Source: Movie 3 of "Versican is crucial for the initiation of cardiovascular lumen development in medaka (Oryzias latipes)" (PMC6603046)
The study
The authors screened chemically (ENU) mutagenised medaka (Oryzias latipes) for embryos with heart and vessel defects. They study one recessive mutant, lht, which carries a change in the 3′UTR of the gene for versican, an extracellular matrix proteoglycan, and compare it with wild-type embryos.

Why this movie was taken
It is the wild-type reference for the endocardium (the inner cell layer of the heart); a separate movie shows an lht embryo at the same age. The embryo is wild type, alive, 60 h post-fertilization, and carries Tg(fli1:GFP), which makes endothelial cells, including the endocardial cells of the heart, fluoresce green. There is one panel and one colour, with no labels, clock or scale bar. Frame interval, playback speed, scale and the orientation of the embryo are not stated. The paper does not say which structure each green area in this movie is.

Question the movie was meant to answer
What do the shape and movement of the GFP-labelled endocardium look like in a wild-type embryo at 60 h?

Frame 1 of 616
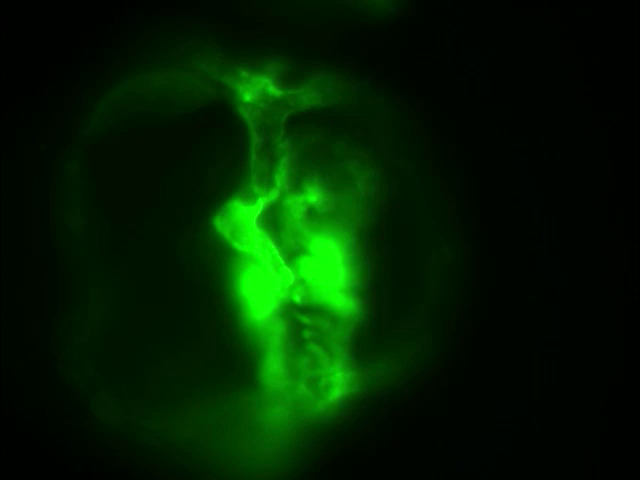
The endocardium is the inner cell sheet of the heart, lining the blood-filled lumen. Around it lie cardiac jelly, a matrix containing versican, and the contractile myocardium, both unlabelled here. Fli1:GFP therefore reports the lining's shape, and its movement will largely reflect the myocardium pulling and squeezing it through the jelly. Because lht alters versican's 3′UTR, this wild-type embryo shows what the lining looks like, and how it moves, when that matrix is normally regulated.

At 60 h the endocardium already forms a continuous, bent, regionally patterned tube. A branched funnel, probably the inflow where yolk veins converge, leads into a wide, thin-walled segment, probably the atrium. The lining then pinches to a narrow neck, probably the atrioventricular canal, and turns into a brighter, angular segment tapering toward the head, probably the ventricle and outflow. This assignment fits the medaka heart, whose venous pole extends forward over the yolk, but beating order should test it. The ventricle may look brighter because its lining is more compact or overlaps itself.

The large bright masses beside the taper are probably head vessels or pharyngeal tissue, since fli1 also marks arch mesenchyme in other fish. One frame cannot fix the phase of the beat.

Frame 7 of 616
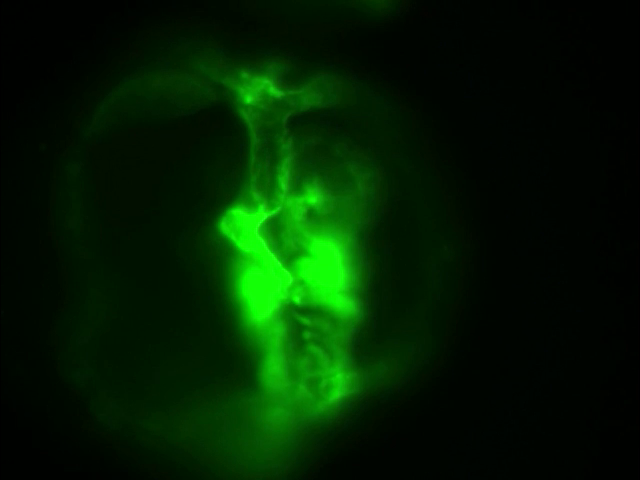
The ventricle is probably emptying while the atrium goes on refilling. The lining of the angular segment draws inward from its outer corner and becomes narrower and more uniformly bright, and the paler interior seen in its taper is lost. The unlabelled myocardium is probably contracting, squeezing the jelly and folding the endocardium around a smaller lumen, so the same GFP-labelled cells overlap more. This probably reflects tissue compaction rather than new GFP, though movement through focus could contribute.

The upper atrium was already open in the first frame, so most of its new width comes at the floor. There the wall on the side facing the head tissue straightens and moves outward, and the junction between the chambers shifts toward the ventricle. Ventricular shortening probably pulls this junction along, helping stretch the atrium as its own muscle stays relaxed. The inflow funnel and head masses barely move, so this is cardiac motion. The opposite changes in the two segments support the chamber assignment, but a full cycle is needed to establish beating order. Blood flow and valve closure cannot be seen.

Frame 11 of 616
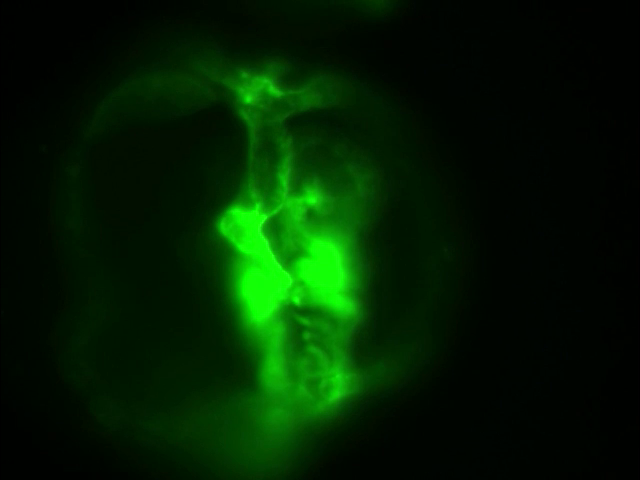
The ventricle has passed peak contraction and is starting to widen, just as the atrium begins its next contraction. Its endocardium widens mainly on the inner curve: the wall facing the head tissue, nearly straight from the bend to the taper, moves outward and bows slightly, while the outer corner hardly shifts. A paler patch inside that corner becomes a little clearer, as expected if the folded lining is opening and its layers overlap less. As myocardial tension falls, the compressed jelly and stretched wall probably recoil, carrying the endocardium with them. Incoming blood could also push it outward, but blood is unlabelled.

Most of the atrium stays long and open, but its lining has begun to draw in just below the inflow funnel, where the lumen narrows and brightens slightly. The first ventricular widening and the first atrial narrowing come so close together that this interval cannot say whether relaxation or an early atrial squeeze opens the ventricle. The connecting neck remains narrow while its ventricular end is drawn along with the inner wall. The inflow and head tissue stay nearly still, arguing against whole-embryo movement, although a small tilt of the ventricle remains possible.

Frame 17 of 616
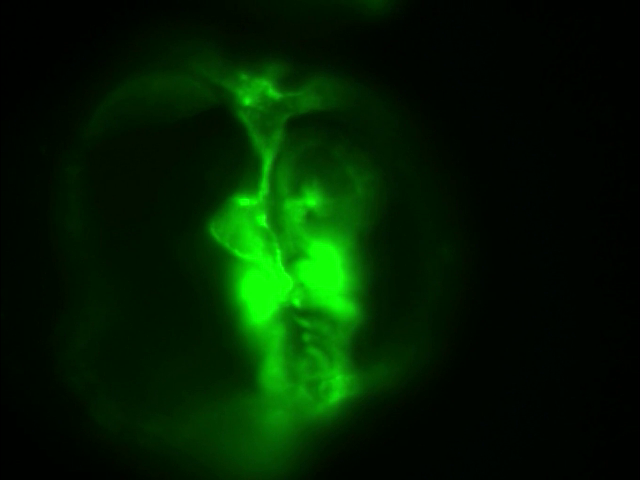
The atrium contracts from its inflow end toward the ventricle, probably driving blood into it. Its lining first pinches just below the inflow funnel, then the narrowing travels down until the once-wide segment is a thin cord. By the time it reaches the canal, the funnel above is already reopening, as expected if muscle excited at the venous pole relaxes first. This order supports the chamber and inflow assignments. The endocardium can fold almost shut because unlabelled myocardium and jelly probably thicken inward around it.

The ventricle fills at the same time: its outer corner bulges away from the head tissue, and its overlapped lining unfolds into a paler sac with a thin edge. About three-quarters of the ventricle's widening in this beat falls within these few frames, so atrial emptying probably does most of the filling, with ventricular relaxation letting it happen.

Two compact, bright patches come apart at the chamber junction, probably thicker endocardium on opposite sides of the opening atrioventricular canal. In zebrafish, endocardial cells cluster at this boundary before the valve cushions form (PMC406391); leaflets cannot be resolved here.

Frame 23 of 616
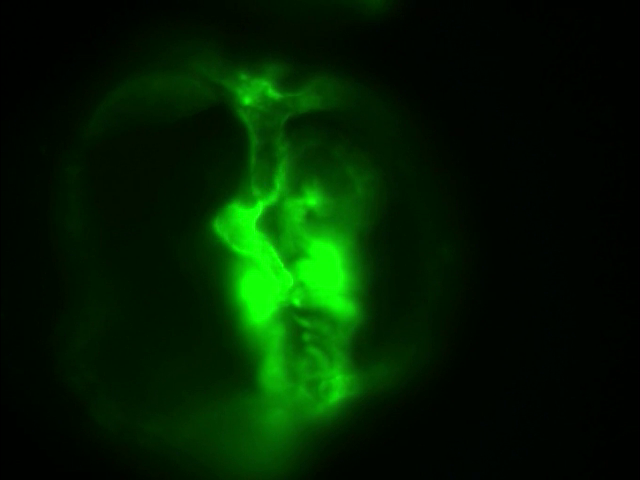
The contraction passes from the atrium through the canal into the ventricle, while the atrium relaxes behind it. The atrial lining reopens from the inflow end, and the pinched cord shortens toward the canal until a parallel-sided, open tube remains above a narrow neck. Blood from the yolk veins is probably refilling it. This atrium-then-ventricle sequence gives the beating order that the first note lacked and strengthens the chamber assignment.

The two bright canal patches meet while the ventricle is still wide and pale, so the canal lining narrows before the main ventricular squeeze. Contracting canal muscle probably presses the thick endocardium and its jelly together, which would limit backflow, although flow itself cannot be seen. The ventricular lining then indents beside the canal on the side facing the head tissue, and the chamber becomes smaller and brighter as its lining folds. The taper still shows a paler interior, so the squeeze probably starts near the canal and has yet to reach the outflow.

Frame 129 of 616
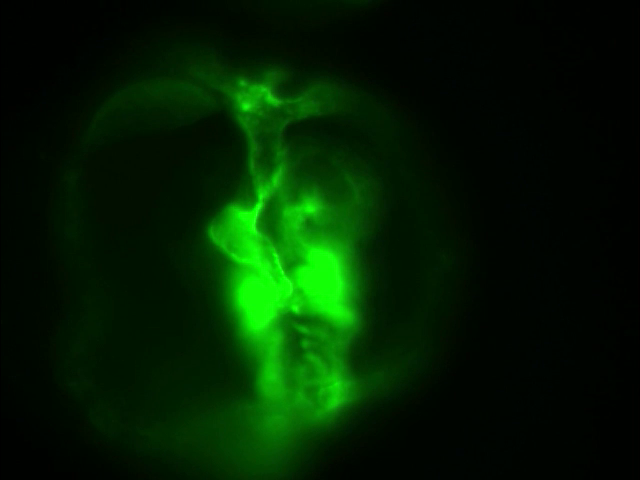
The wild-type endocardium keeps a stable, repeating beat. About five cycles later, it runs through the same sequence every 21 to 22 frames, with no lasting change in chamber shape or brightness. The lining therefore folds and reopens reversibly, and its brightening with each ventricular squeeze reflects compaction, not new GFP. Elastic recoil of the jelly and heart wall probably helps restore its shape. Without a frame interval, heart rate cannot be calculated.

The phases are uneven. The whole atrial lining stays wide for about half the cycle, then the pinch sweeps from inflow to canal in roughly a third of a beat, about eight frames. The ventricular lining takes somewhat longer, about nine frames, to tighten, then stays compact until the next atrial wave begins and unfolds mostly as the atrium empties. That fits atrial contraction doing most of the filling, although recoil of cardiac jelly has been proposed to reopen embryonic ventricles (PMC6463132), and timing alone cannot separate the two.

The canal patches part during the wave and merge before the ventricle tightens. Such timing would limit backflow even without formed leaflets. Here the ventricle is full and the atrium is reopening from its inflow end, slightly earlier in the beat than in the last note.

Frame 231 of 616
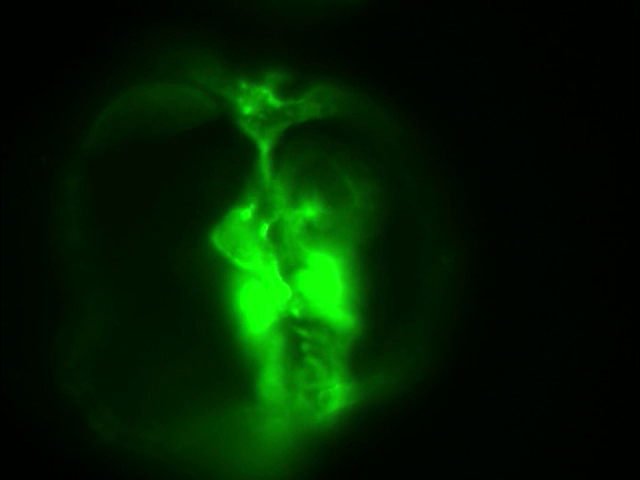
The wild-type heart keeps the same beat: its lining returns to almost the same shape after 22 frames, as before, with no lasting change in the chambers or in GFP. Fully reversible folding over this many beats suggests that conduction and the recoil of jelly and wall are steady.

The cycle also shows when the canal opens. The canal patches begin to part while the atrial pinch is only starting below the inflow funnel, well before it reaches them, and just as the ventricle starts to widen. The canal's own muscle is probably relaxing: in embryonic hearts, cushions are thought to reopen when the surrounding myocardium relaxes rather than by blood pressure (PMC6463132). Pressure carried through the blood could still add to it, but nothing here reports pressure. Now the patches stand wide apart while the upper atrium is a closed cord, so the inflow is narrowed just as the exit is open, which favours forward flow.

The ventricle fills in sequence too: its lining has unfolded beside the canal while the taper is still compact. The taper opens later in the beat, then stays open until the squeeze reaches it, which supports contraction ending at the outflow.

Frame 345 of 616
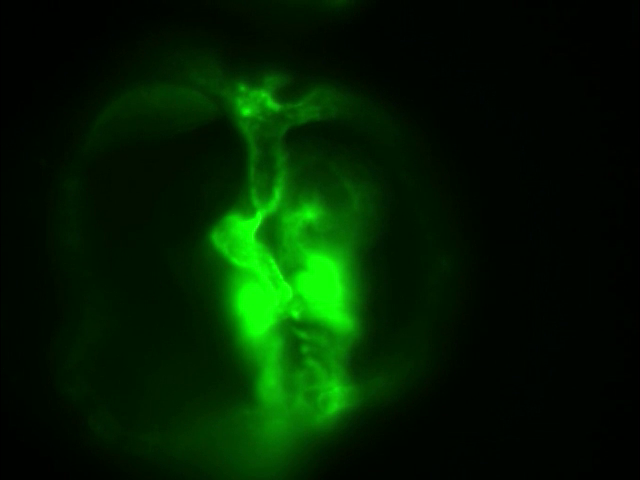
The wild-type endocardium still repeats the same beat, and its lining regains almost exactly the same shape after 22 frames. With no lasting change in either chamber or in GFP, the wall shows no sign of fatigue or progressive stretching over this interval.

The canal lining stays shut for much longer than it is open. Its patches come together as the atrial pinch arrives, remain joined through the whole ventricular squeeze and part only with the next atrial wave, so the canal is closed for roughly two-thirds of the beat. A gap too narrow to resolve could remain. Local muscle and jelly probably hold the thick lining together, and a long closure would suit a heart without resolvable leaflets.

While the canal is shut, the atrial floor changes from a tapered end to a broader base as the junction is drawn toward the ventricle, supporting the idea that ventricular shortening helps the atrium refill. Here that squeeze is just starting beside the canal, with the taper still open.

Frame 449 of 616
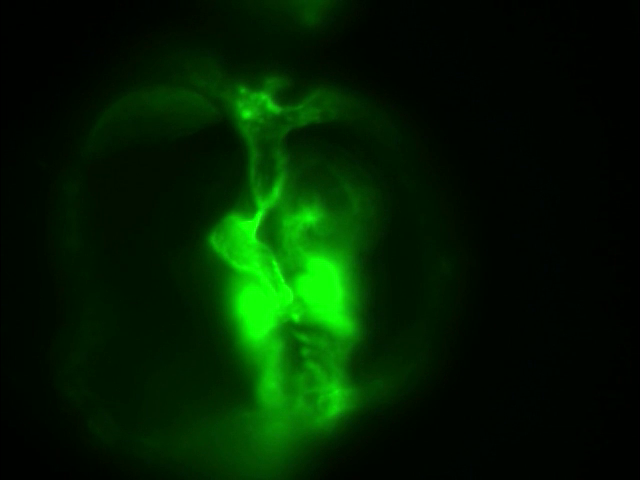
The wild-type heart is still beating in the same atrium-to-ventricle order, with no lasting change in its lining or GFP. Here the canal has just closed, the atrium is reopening, and the ventricle is still wide, slightly earlier in the beat than in the last note.

The heart works between two nearly fixed ends. The inflow funnel and the rounded tip of the taper beside the head tissue hardly move, while the canal between them travels toward the taper as the ventricle tightens. Attachments at the venous pole and outflow probably let ventricular shortening stretch the atrium, rather than shift the whole heart. The ventricle also empties unevenly: its taper closes to a dense cord, but the outer corner stays mottled, so some lumen probably remains there.

The rhythm itself is steady: just under five beats pass between the last note and this one, at about 21.5 frames each. Through most of this stretch each image is held for about three frames, so the chambers seem to stand still mid-wave and then jump. That comes from the recording and is not arrhythmia.

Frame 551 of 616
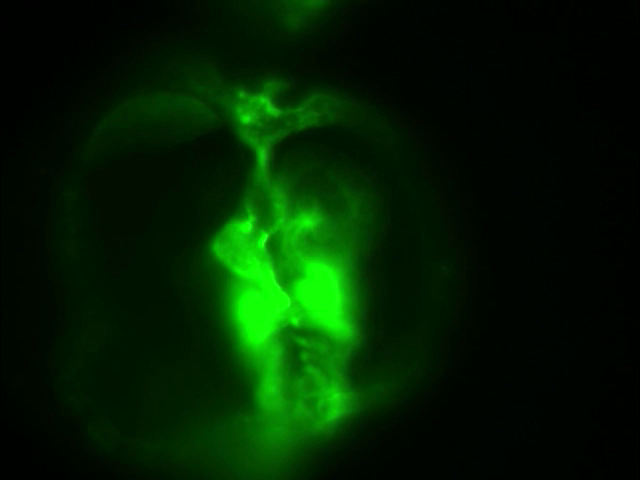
The wild-type heart is still beating in the same order, with no lasting change in its lining or GFP. The rhythm is unchanged too: the shape at the last note returns after four beats, and the motion now runs smoothly, without the earlier stalls and jumps.

Here the atrium has just closed below the inflow, while its lower half is still open into the canal. The ventricle has unfolded beside the canal, and its taper is still compact.

The canal opens unevenly. The patch at the chamber's outer shoulder does most of the moving: it swings back toward the atrium, about three times as far as its partner, which stays almost in place on the inner curve. They then rejoin as a wedge once the atrial cord reaches them. As the ventricle fills and its shoulder lifts, that side of the lining is probably carried with it, while the inner curve acts as the hinge; local differences in jelly and muscle could contribute. In zebrafish, versican is expressed in the muscle of the atrioventricular canal at 48 h (PMC3962429, PMC3197495), so this is a useful place to compare with lht.

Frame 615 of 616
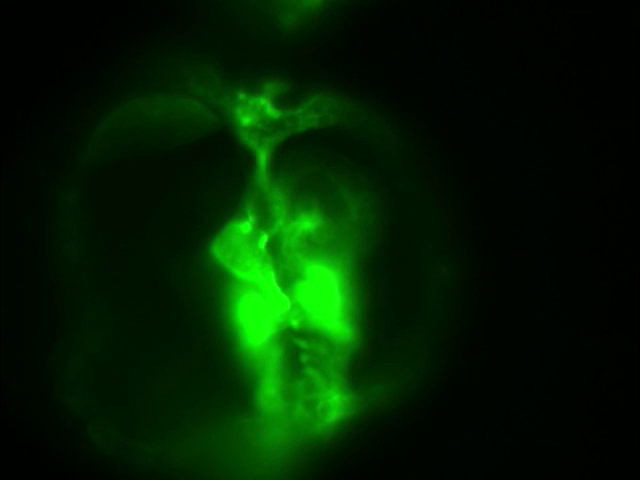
The wild-type heart is early in another atrial contraction, with no lasting change in its lining or GFP. The atrium is a cord below the inflow, the canal patches stand apart and the ventricular taper is still compact. This nearly matches the last note 64 frames later, three beats of about 21.4 frames, so the rhythm holds to the end.

Atrial refilling has stages. The upper atrium reopens while the ventricle is still wide, so its own recoil and venous inflow probably start the filling. Most of the broadening of the atrial floor, and its move toward the taper, comes as the ventricle tightens, so ventricular shortening probably helps. The floor then goes on widening slightly while the ventricle stays compact, so venous inflow probably completes the refill.

When stretched, the atrial lining thins and shows scattered bright spots, probably the thicker cell bodies of flattened endocardial cells. For comparison with lht, the wild-type reference is a continuous lining that folds in order, closes at the canal and reopens fully.

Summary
The wild-type endocardium lines a two-chambered heart that beats from inflow to outflow. Unlabelled myocardium, acting through cardiac jelly, probably folds the fli1:GFP lining. The ventricle tightens over frames 1–7 and begins to widen around frame 11, almost as the atrium starts to pinch below the inflow funnel. By frame 17 the atrium has closed down to a cord, the canal patches have parted and the ventricle has unfolded into a pale sac. By frame 19 the patches have met; around frame 23 the atrium has reopened from its inflow end, and the squeeze begins beside the canal before reaching the taper.

The heart beats about 28 times, every 21.5 frames on average, with no missed beat. GFP brightness at a matched phase stays within about 2% in atrium and ventricle. Through frames 41–137 and 335–443 each image is held for about three frames, so the stalls and jumps there are not arrhythmia. The slow displacement to frame 615 is shared by inflow and head tissue, so the embryo drifts. Heart rate in real time is unknown.

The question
The wild-type endocardium is a continuous, bent tube: a branched inflow, a long thin-walled atrium, a narrow canal with thick lining, and an angular ventricle tapering to the outflow. It folds in order, with the atrium closing to a cord (frame 17), the canal closing (frames 19–23), and the ventricle compacting (frames 1–7); both chambers reopen fully. The atrial pinch takes about a third of the beat to travel from inflow to canal. Frames 129, 345 and 615 show the pattern persisting.

The movie answers the question clearly for outline and motion in this view. It answers only partly for cell shape, leaflets, three-dimensional form and speed, and the compact ventricular taper is too bright to show internal detail. One embryo cannot show normal variation, and this movie alone cannot show what lht changes.

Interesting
1. The canal lining forms two bright patches that stay joined for about 70% of the beat (frames 17, 345). They could limit backflow before leaflets form, although flow imaging found backflow through the valveless medaka canal at 8 and 13 days (PMC11346936). I am confident of the timing, less so of the function, and a narrow gap could be hidden by the bright compact ventricle. Tracking labelled blood cells during light-sheet imaging would test it.

2. The patches open unequally: the patch at the outer shoulder swings toward the atrium, about three times as far as its partner, which stays almost in place on the inner curve (frames 551, 615). Ventricular filling could carry the shoulder while the inner curve acts as a hinge, though viewing angle might exaggerate it. The difference recurs throughout the movie; its cause is uncertain. Three-dimensional imaging with versican staining and a myocardial reporter, in wild type and lht, would test it.

3. The atrium refills in stages: its upper part reopens first, then its floor broadens and moves toward the taper as the ventricle shortens, with a little more widening once the ventricle is compact (frames 23, 345, 449). Ventricular contraction may thus help draw in venous blood without being the only cause. The sequence is clear, but the cause is uncertain. Blocking ventricular contraction optogenetically while measuring atrial volume and inflow would test it.

